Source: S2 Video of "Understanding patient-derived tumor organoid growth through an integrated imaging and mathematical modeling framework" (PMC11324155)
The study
The authors culture organoids from the colorectal tumors of three patients (lines UK, UP and US), image them repeatedly, segment and track each one with a neural network, and fit mathematical growth models to the measurements.

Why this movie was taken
It shows the image analysis applied to the UK line, untreated. Dissociated single cells were seeded in basement membrane extract gel (1,000 per well of a 96-well plate) and cultured for 4 days before Day 0. The images are label-free brightfield; each is a 2D projection (extended focal imaging) of a multi-Z scan. In the network's output, blue marks objects classed as live, red those classed as dead, and green lines are tracks; the first and last frames supplied show no overlay. Single panel. The caption gives Day 0 to Day 5, and the methods give imaging on Days 0, 3 and 5; how the 7 frames map onto these days is not stated. No clock or scale bar is visible.

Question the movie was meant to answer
What happens to the size, shape and position of individual UK organoids between imaging time points, and does it differ from one organoid to another?

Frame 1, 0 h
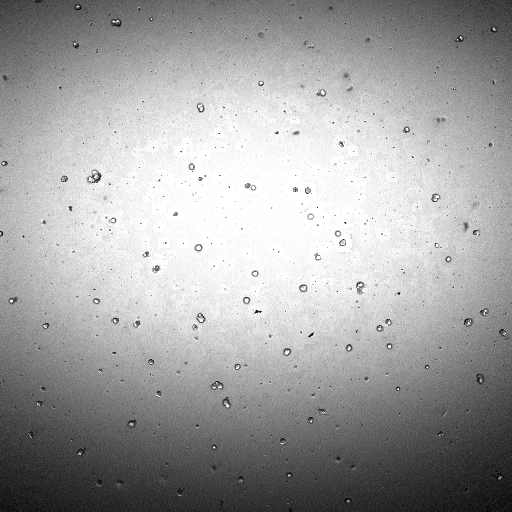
These are colorectal tumour cells from one patient (line UK), seeded singly in basement membrane gel and, if this frame is Day 0, four days into culture. In organoid culture generally, laminin and collagen IV in such a gel engage integrins and help epithelial cells survive without a tissue. Cells able to proliferate divide in place, and their daughters stay joined by cadherin junctions, building a ball that may later hollow into a cyst. Cells that fail to establish shrink and fragment. With no drug present, the experiment asks how far growth, shape and position differ between organoids from one tumour.

The population is at an early and already uneven stage. Many bodies are smooth-rimmed and round, about 35-45 µm across; that is too large for typical single epithelial cells, so they are probably already small clusters built during those four days. Some are paired or lobed, and one multi-lobed cluster, about 90 µm, is clearly larger than the rest; division or adhesion between neighbours could each produce these forms. Other bodies are ragged and granular, and the gel holds many fine specks, probably debris from cells that died after dissociation. Most bodies sit well apart, so many could grow independently, but at the centre a dark granular body and a clear round one already touch. The bright centres may be only refraction in brightfield, so they are not evidence of lumens, and one frame cannot show which will grow.

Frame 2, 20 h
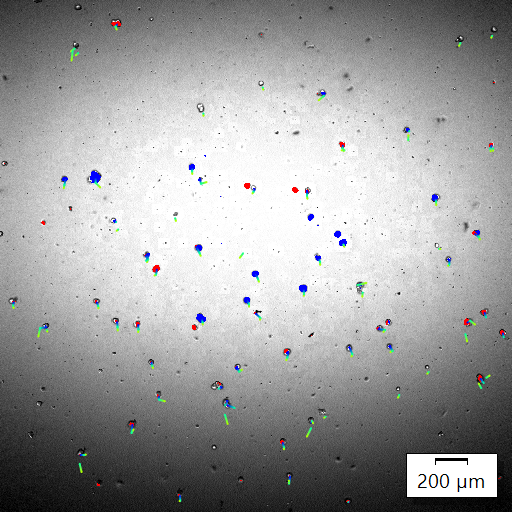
The organoids show no visible growth, division or movement. Each body, and even the fine debris, keeps its shape and place, so this is probably the same scan with the network's output added, not 20 h of biology.

Smooth, round bodies are mostly called live, as is the largest lobed cluster, near 90 µm, while several granular ones are called dead, consistent with lost membrane integrity and fragmentation. Dead calls make up about a third of the labelled area, but they rest on appearance, not a viability dye. Many bodies in the dimmer periphery carry both labels or are only partly marked, so death there is uncertain.

Most tracks are short and point the same way. A first scan has no past to trace, so these lines probably join each organoid's positions over the whole series. Their shared direction suggests displacement of the gel or plate more than individual migration.

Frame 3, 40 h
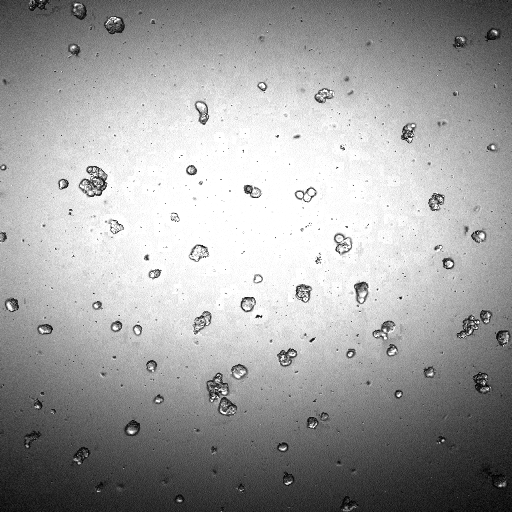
The organoids have grown substantially but very unevenly, probably by division of cells that stay adherent. The large lobed cluster has gone from about 90 to 180 µm, and one smooth central organoid from about 45 to 95 µm. That doubling implies roughly eightfold volume, near three rounds of division if solid, fewer if a lumen formed; this may therefore be the Day 3 scan rather than 40 h. Other round organoids rose only from about 42 to 60 µm, and some debris-like bodies did not grow at all.

Shape diverges too: some organoids stay round and smooth, while others become lobed, as if growth were uneven around the surface or neighbours had met. The dark and clear pair at the centre, already in contact, has enlarged until its members overlap, and separate neighbours right of centre now touch, mainly through expansion. Two smooth bodies right of centre that were called live are now only scattered fragments, suggesting death.

The earlier dead calls need correcting: several bodies so marked, including one near the top edge, became large lobed organoids. Debris and organoids shifted together by about 25 µm, supporting shared gel or plate displacement over migration.

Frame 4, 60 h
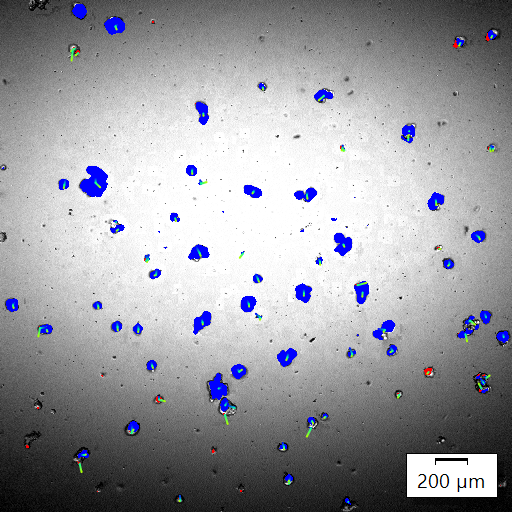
The organoids did not visibly grow, divide or move over this interval. Every outline and debris speck matches the previous frame, so this is probably the same scan with the network's output added, and it says nothing about growth rate.

Most organoids, lobed as well as round, are now classed live, consistent with a largely viable, proliferating population. Dead calls are down to about 3% of the labelled area, among them a small granular body toward the lower right. The calls still rest on appearance: a scattered fragment cluster right of centre is partly marked live, and the lower of two ragged clusters near the right edge carries both labels although it has grown.

Touching organoids, including the central pair with one dark and one clear member, are covered by a single live region. Some apparent size and shape change could therefore come from neighbours meeting rather than cell division. The tracks are the same lines as in the previous overlay, drawn for the whole series, so they add no new evidence about movement. The longer ones sit mainly on partly marked bodies and may link different fragments rather than show migration.

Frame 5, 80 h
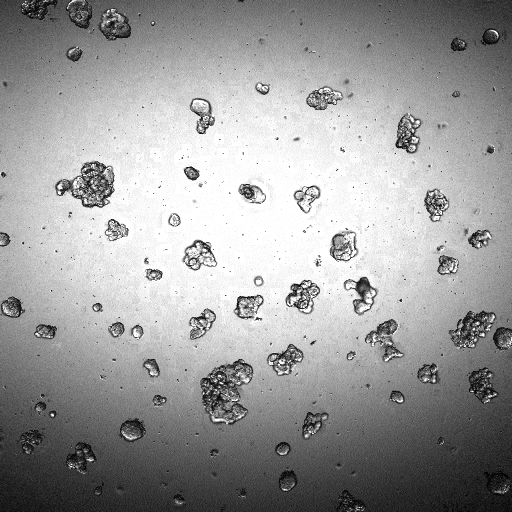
The organoids have grown strongly again, most likely by continued division, so this is probably the Day 5 scan. The large lobed cluster on the left has gone from about 180 to roughly 270 µm. Growth stays uneven: one lower-left organoid has enlarged from about 100 to 150 µm but remains round, while a few small round bodies near the centre and lower left stay near 60 µm. These few grew in the previous interval and have now almost stopped, perhaps because their cells have arrested or differentiated; in colorectal cancer spheroids, dormant cells were found to be differentiated yet still clonogenic (PMC6028508).

Many formerly smooth organoids are now budded, including the central one just above the largest mass, suggesting local outgrowth rather than even expansion. Meetings between neighbours add to apparent size: three separate bodies at lower centre now form one outline about 400 µm long, and the upper ragged cluster near the right edge has met its round neighbour. They may have fused, but in a projection organoids at different depths can merely overlap.

The small lower-right body I listed among the dead has roughly doubled in diameter and become lobed, so that call was wrong; scattered fragments nearer the centre have not regrown. Debris and organoids again shifted together, by about 15 µm, so independent migration is not evident.

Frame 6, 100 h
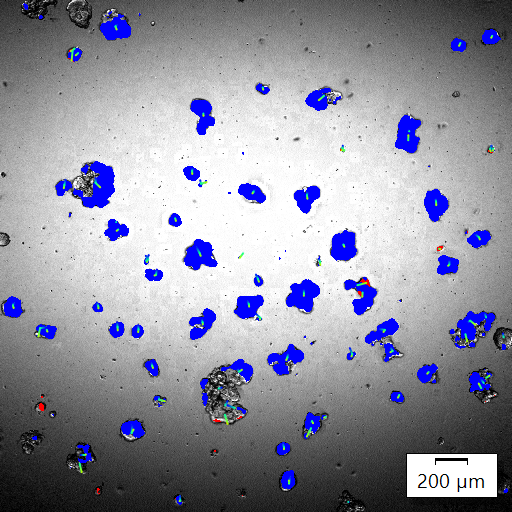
The organoids show no visible growth, budding or movement over this interval. Every lobe and debris speck keeps its place, so this is probably the Day 5 scan again with the network's output added.

Most organoids, budded or round, are classed live. So are several small round bodies that barely grew since the previous scan, which fits arrested or slowly cycling cells better than death, although appearance alone cannot settle it. Dead calls, about 1% of the labelled area, fall mainly on a few small bodies, including one at lower left. In the curved organoid right of centre they cover part of a dark lobe, possibly dying or simply thick tissue, but also the empty notch beside it, so cell death there is doubtful.

The joined mass at lower centre and the large left cluster are only partly marked, less than a fifth of the mass and about three fifths of the cluster, and the mass carries several tracks. Areas from these masks would therefore understate growth in the largest, most lobed organoids. The tracks are the same lines as in the earlier overlays, giving no new evidence of migration.

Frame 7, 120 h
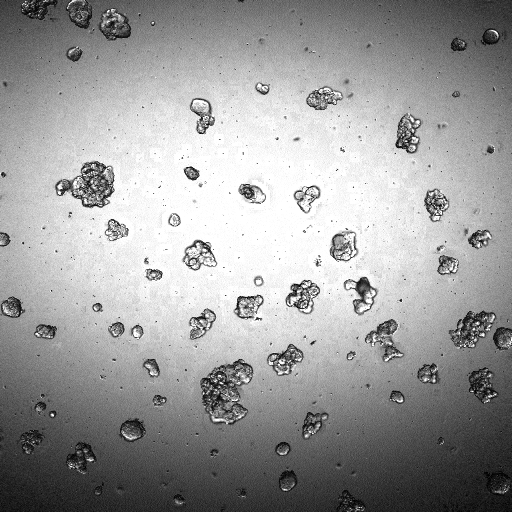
The organoids show no growth, division or movement here because this is the 80 h image repeated exactly, presumably the Day 5 scan without the network's output. Any label-time change between 80 and 120 h is therefore not biology.

The bare view weakens some dead calls. The small lower-left body called dead is round with an intact rim and is larger than in the first two scans. The dark lobe of the curved organoid right of centre is smooth rather than fragmenting, so dense or overlapping tissue is as likely as death there.

If the three distinct scans are Days 0, 3 and 5, the large left cluster's widths (90, 180, 270 µm) imply about 1.0 and then 0.9 volume doublings per day, with no strong slowing, provided depth grew like width and no lumen formed. Some small round organoids behave differently: two went from about 42 to 60 µm by the second scan and then nearly stopped. One lower-left organoid reached about 150 µm while staying round. Organoids from one tumour thus differ in growth, in when growth stops and in budding, perhaps through cell state or genotype.

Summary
Tumour cells held in basement membrane gel form separate epithelial clusters, which probably enlarge because daughter cells stay attached. The frames hold only three distinct scans: 0-20 h, 40-60 h and 80-120 h by label, probably Days 0, 3 and 5. The pauses between are repeated images, not biological rest; the 120 h frame is identical to the 80 h one.

In the first scan many bodies are round and near 35-45 µm, so probably already multicellular; one lobed cluster reaches 90 µm. By the second, bodies that could be followed have grown a median 1.8-fold in diameter and about a third have at least doubled, partly by meeting neighbours; some have become lobed and two have broken into fragments. By the third, many are budded. The large left cluster has gone through 180 to about 270 µm, near one volume doubling per day if those days are right. Other organoids have stayed small.

Organoids and debris shifted together between scans, so the gel or plate probably moved. Individual divisions, lumens and the mechanism of budding cannot be seen.

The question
Partly answered. UK organoids clearly differ in size and shape: comparing 0, 40 and 120 h, the left cluster tripled in diameter, two small round ones rose from about 42 to 60 µm and then nearly stopped, and some became budded while one at lower left grew to about 150 µm and stayed round. Position changed little: shared shifts of about 25 and then 15 µm match the debris, and once these are removed most organoids lie within about 20 µm of where they were. Embryonic chicken gut organoids, by contrast, moved 144-458 µm in 24 h (PMC6514079), so travel on that scale is not evident here, though rotation between scans would be missed.

The 60 and 100 h overlays show tracking but miss parts of large lobed organoids and join neighbours; some growing bodies are mislabelled dead. The track lines are the same in all three overlays, so they count once as evidence. Exact rates remain uncertain because the days are inferred and projection hides depth.

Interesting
Two near neighbours at the centre began at about 43 and 46 µm; the second became budded and about 170 µm wide, while the first reached about 60 µm and almost stopped. Their shared surroundings suggest an intrinsic difference, such as genotype or entry into a dormant, differentiated state like that described in colorectal cancer spheroids (PMC6028508). The divergence is clear, the cause a guess. Live cell-cycle and LGR5 reporters, then single-organoid sequencing, would test it.

Several granular bodies called dead at 20 h later grew, though at least one stayed a ragged speck, and two smooth bodies called live fell apart. Granularity may mark stressed or recovering cells, or simply overlying debris. I am fairly confident some calls were wrong, but unsure why. Time-lapse with a membrane-impermeant dye and a caspase reporter would tell.

Two separate organoids right of centre touched by 40 h and appeared as one compact body by 120 h. This may be coalescence driven by cell adhesion, or overlap in depth; I am moderately confident of contact, less of fusion. Mixing differently labelled organoids, imaging in 3D and blocking E-cadherin would separate these.

